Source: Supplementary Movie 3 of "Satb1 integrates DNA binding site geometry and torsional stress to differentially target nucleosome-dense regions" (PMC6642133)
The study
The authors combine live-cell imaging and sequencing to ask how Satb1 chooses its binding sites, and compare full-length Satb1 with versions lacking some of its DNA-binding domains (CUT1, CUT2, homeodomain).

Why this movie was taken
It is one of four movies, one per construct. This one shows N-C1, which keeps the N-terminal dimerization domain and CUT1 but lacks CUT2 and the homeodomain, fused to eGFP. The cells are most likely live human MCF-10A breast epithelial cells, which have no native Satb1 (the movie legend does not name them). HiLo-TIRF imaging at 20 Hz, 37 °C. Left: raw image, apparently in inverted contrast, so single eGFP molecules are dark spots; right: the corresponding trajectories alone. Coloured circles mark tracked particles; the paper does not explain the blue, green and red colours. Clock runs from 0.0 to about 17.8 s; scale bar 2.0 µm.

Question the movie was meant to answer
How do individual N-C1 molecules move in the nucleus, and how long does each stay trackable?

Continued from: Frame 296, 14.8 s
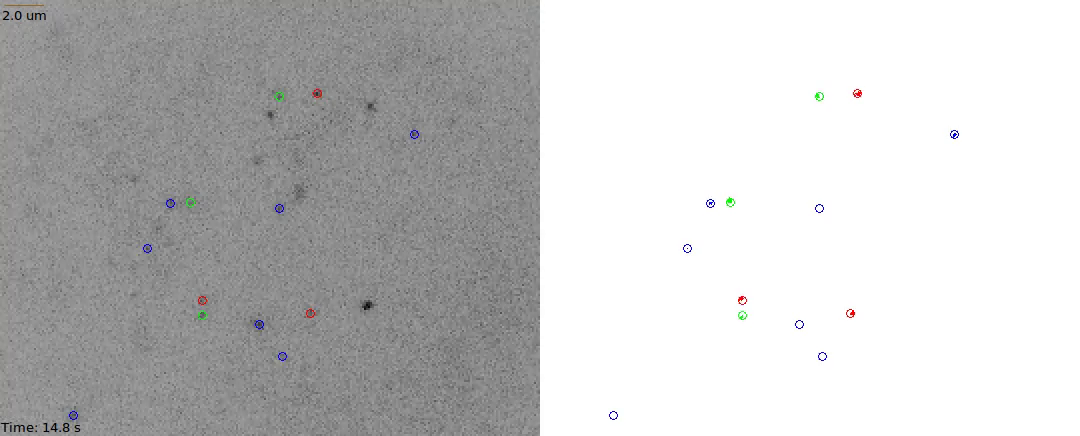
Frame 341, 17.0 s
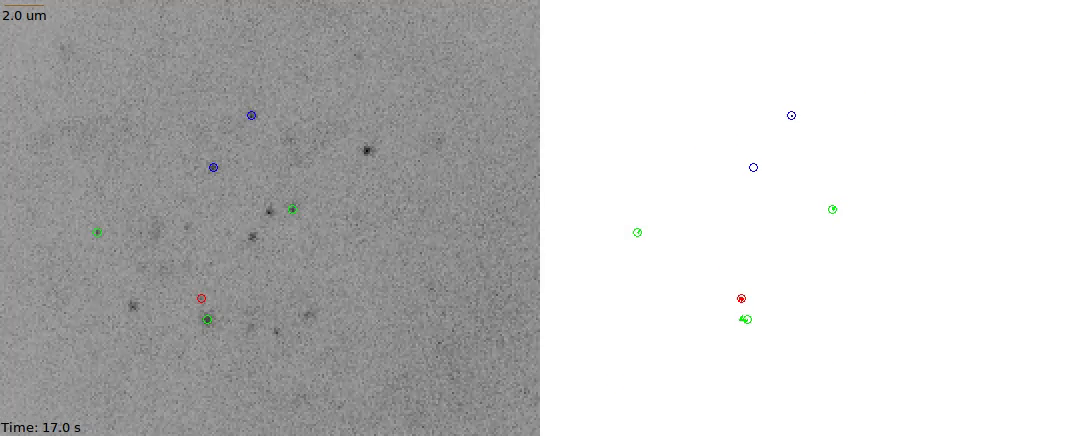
N-C1's confined core largely turns over: tracks first rise to about 14 at 15.2 s, then fall to six, and only the lower-left pair, red- and green-marked, survives of the 13 at 14.8 s. The red-marked molecule stays within about 0.1 µm, so it has now held for about 4.1 s, probably on chromatin through CUT1. Its neighbour drifts little until 16.6 s, then shifts about 0.25 µm by 17.0 s with its light inside the marker, as local chromatin motion or a loosened hold could produce.

The long-lived upper molecule loses its track by 15.1 s after about 5 s, but a brief track occupies the same site at 15.9 and 16.2 s. A gap this long allows blinking, or rebinding at that site.

A central molecule, compact but untracked at 15.5 s, stays nearly fixed from 15.9 to 17.0 s, a new candidate hold. Upper right, a track ends after 16.6 s, yet intense light lies about 0.25 µm away at 17.0 s. The fall in tracks could come from exchange, bleaching or focus change.

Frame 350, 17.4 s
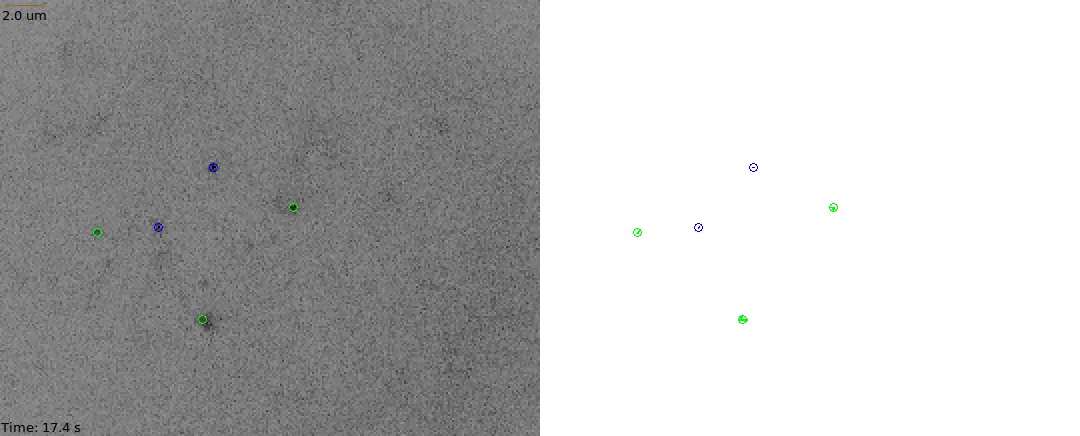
N-C1's remaining confined molecules mostly hold while mobile ones pass out of view: five of six tracks survive to 17.2 s and four to 17.4 s. The long-lived lower-left molecule ends after 17.1 s, already very pale and without drifting, so release after about 4.2 s cannot be told from eGFP bleaching or blinking. Its neighbour returns over about 0.4 s to its earlier cluster, weakening the idea of a loosened hold. Tethered motion with chromatin could do this, but light remaining beside the marker also allows two nearby emitters.

The central molecule pales from 17.1 s and is intense again at 17.4 s within about 0.1 µm, probably through blinking or brief defocus rather than release. In contrast, the intense unmarked upper-right particle shifts about 0.3 µm by 17.1 s, pauses, pales beside a diffuse smear at 17.3 s and is gone by 17.4 s, as a weakly held molecule or assembly moving off or out of focus might. A new left-central track begins at 17.1 s where diffuse light already lay, suggesting slowing or refocusing.

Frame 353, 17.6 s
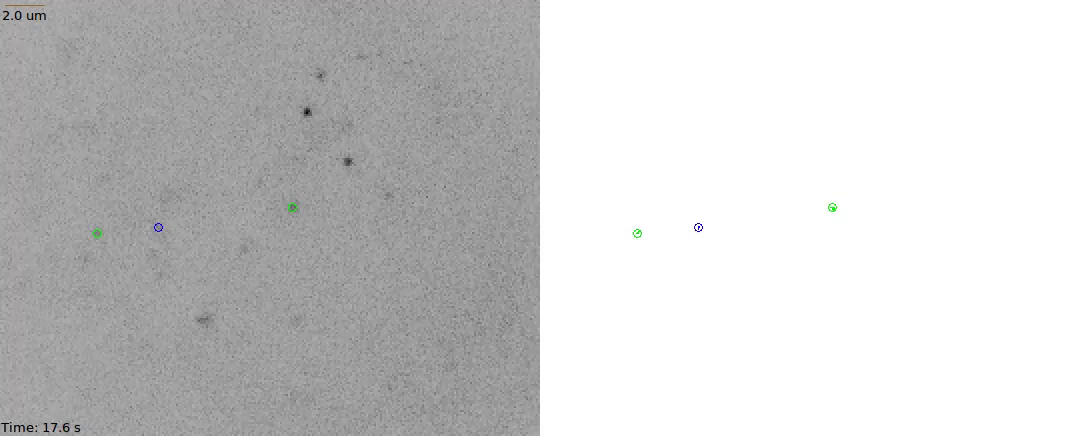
N-C1 loses two more trackable molecules as new ones arrive, while three of five tracks stay within about 0.1 µm, as expected of chromatin-held protein. The brief upper central molecule, compact and intense at 17.4 s, is gone by 17.5 s with no clear light left: release, bleaching and blinking all fit.

At the lower-left site, light appears both inside the marker and about 0.6 µm beside it at 17.5 s, then as an elongated smear at 17.6 s, when the track ends. Two nearby N-C1 emitters now seem likelier than one tethered molecule, so the earlier shift and return may partly be linkage between them. Light outlasts the track, so release is not shown.

Two intense particles and a paler one appear at upper right by 17.6 s, probably slowing or entering focus; the resulting display lightening partly explains why the tracked molecules look paler. A faint right-central particle stays within about 0.2 µm, untracked, another possible missed hold.

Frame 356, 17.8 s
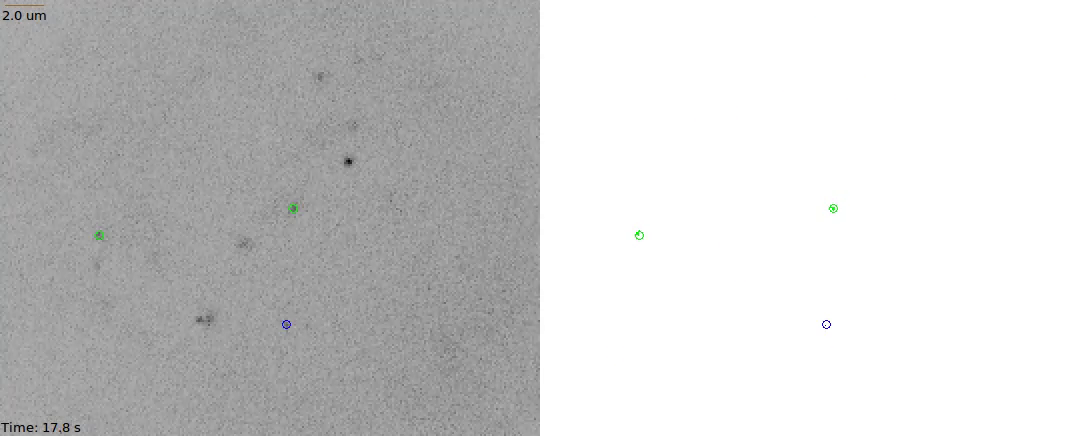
N-C1 still shows a few confined molecules while others come and go, but far fewer are tracked than at the start. The two longer-lived tracks continue: the central molecule moves no more than about 0.1 µm and the left peripheral one about 0.15 µm, as expected on chromatin, probably through CUT1. The brief left-central track ends by 17.7 s, and a new one starts at lower centre, where faint but distinct light appears inside its marker at a spot that was dark at 17.6 s. That fits a newly arrived or slowed molecule, or an eGFP returning from a dark state.

The two intense upper-right particles part ways. One vanishes by 17.7 s without drifting, through bleaching, blinking or fast escape; its neighbour stays within about 0.1 µm and compact yet untracked, another possible missed hold.

At the lower-left site, light resolves at 17.8 s into two lobes about 0.5 µm apart, strengthening the two-emitter reading. So far, the movie supports a mix of brief visits and confined states tracked for up to about 6 s, the longest being the left peripheral molecule followed from the start, but track lifetimes alone cannot give N-C1's binding time.

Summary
N-C1 molecules in the nucleus alternate between brief visits and confined states. The confined ones probably ride on chromatin, held through CUT1, though crowding or N-terminal assembly could also slow them. Tracked particles rose from 17 at 0.0 s to a peak of 28 at 1.2 s, fell to four to six at 9.1-9.8 s, rebounded to 12-14 at 10.4 and 15.2 s, and were three at 17.8 s. The recording continues to 40 s, and the numbers keep falling to zero to two. Averaged over the whole movie, they decline roughly exponentially with a time constant near 11 s, as cumulative eGFP bleaching would produce; exchange, blinking and focus changes probably cause the short dips and rebounds.

Some molecules stayed within about 0.1-0.2 µm for seconds. The left peripheral one, tracked from the start, lasted to 6.2 s and an upper one from 9.9 to 14.8 s. Most long tracks ended without drifting, so release cannot be separated from eGFP going dark. A few intense particles hopped 0.3-0.9 µm between brief pauses, consistent with searching or loosely held protein.

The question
Largely answered for trackable time. About 205 tracks appear in 40 s. Tracked N-C1 mostly jiggles within about 0.1-0.2 µm. Marker colours sort tracks by lifetime: about 84% last under 2 s (blue), 12% last 2-4 s (green) and seven tracks, 3%, last over 4 s (red), with a median near 0.8 s. Almost none is shorter than 0.4 s, so the briefest visits were probably filtered out.

The companion movies help. The N-terminal domain alone gives only about 41 tracks, at most one passing 2 s, although many untracked spots are visible. This supports CUT1 as the part that makes N-C1 trackable. Full-length Satb1 and ∆HD give about 275 and 262 tracks, with medians near 0.7 s and longest tracks of 6.1 and 4.8 s, so no clear gain from CUT2 or the homeodomain shows in lifetime. Each construct is one movie, with unknown expression and bleaching, so this comparison is only suggestive.

Fast diffusers blur, several compact spots go untracked, and tracks stop while light remains (4.8, 11.0, 17.6 s). In other single-molecule work, bleaching makes residence times look too short [PMC5482060]. Trackable time is thus not binding time.

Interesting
First, some sites are reoccupied. Three sites that lost their tracks at 4.7 s were lit again within 0.2 s, and the lowest site carries tracks near 9.8 s and again at 14.8 s, within about 0.2 µm. Short gaps are most simply blinking; longer ones could mean rebinding at favoured chromatin. Confidence is high for recurrence, low for rebinding. Two-colour sparse HaloTag labelling could test whether different molecules use one site.

Second, some unusually intense particles are more mobile than the confined core (2.3-2.6 s and 13.3-13.9 s), pausing 0.2-0.3 s between hops in the second case. They could be N-terminal assemblies searching chromatin, or single molecules in better focus. Confidence is moderate for the hops, low for assembly. Counting bleaching steps and repeating with a dimerization mutant would help.

Third, lower-left light forms two lobes about 0.5 µm apart at 17.8 s, near where two tracks lay about 0.9 µm apart at 14.8 s. Neighbouring binding sites are possible, but chance proximity is not excluded. Confidence is moderate for two emitters, low for a link. Co-imaging labelled chromatin, and comparing with a CUT1 DNA-contact mutant, could test this.

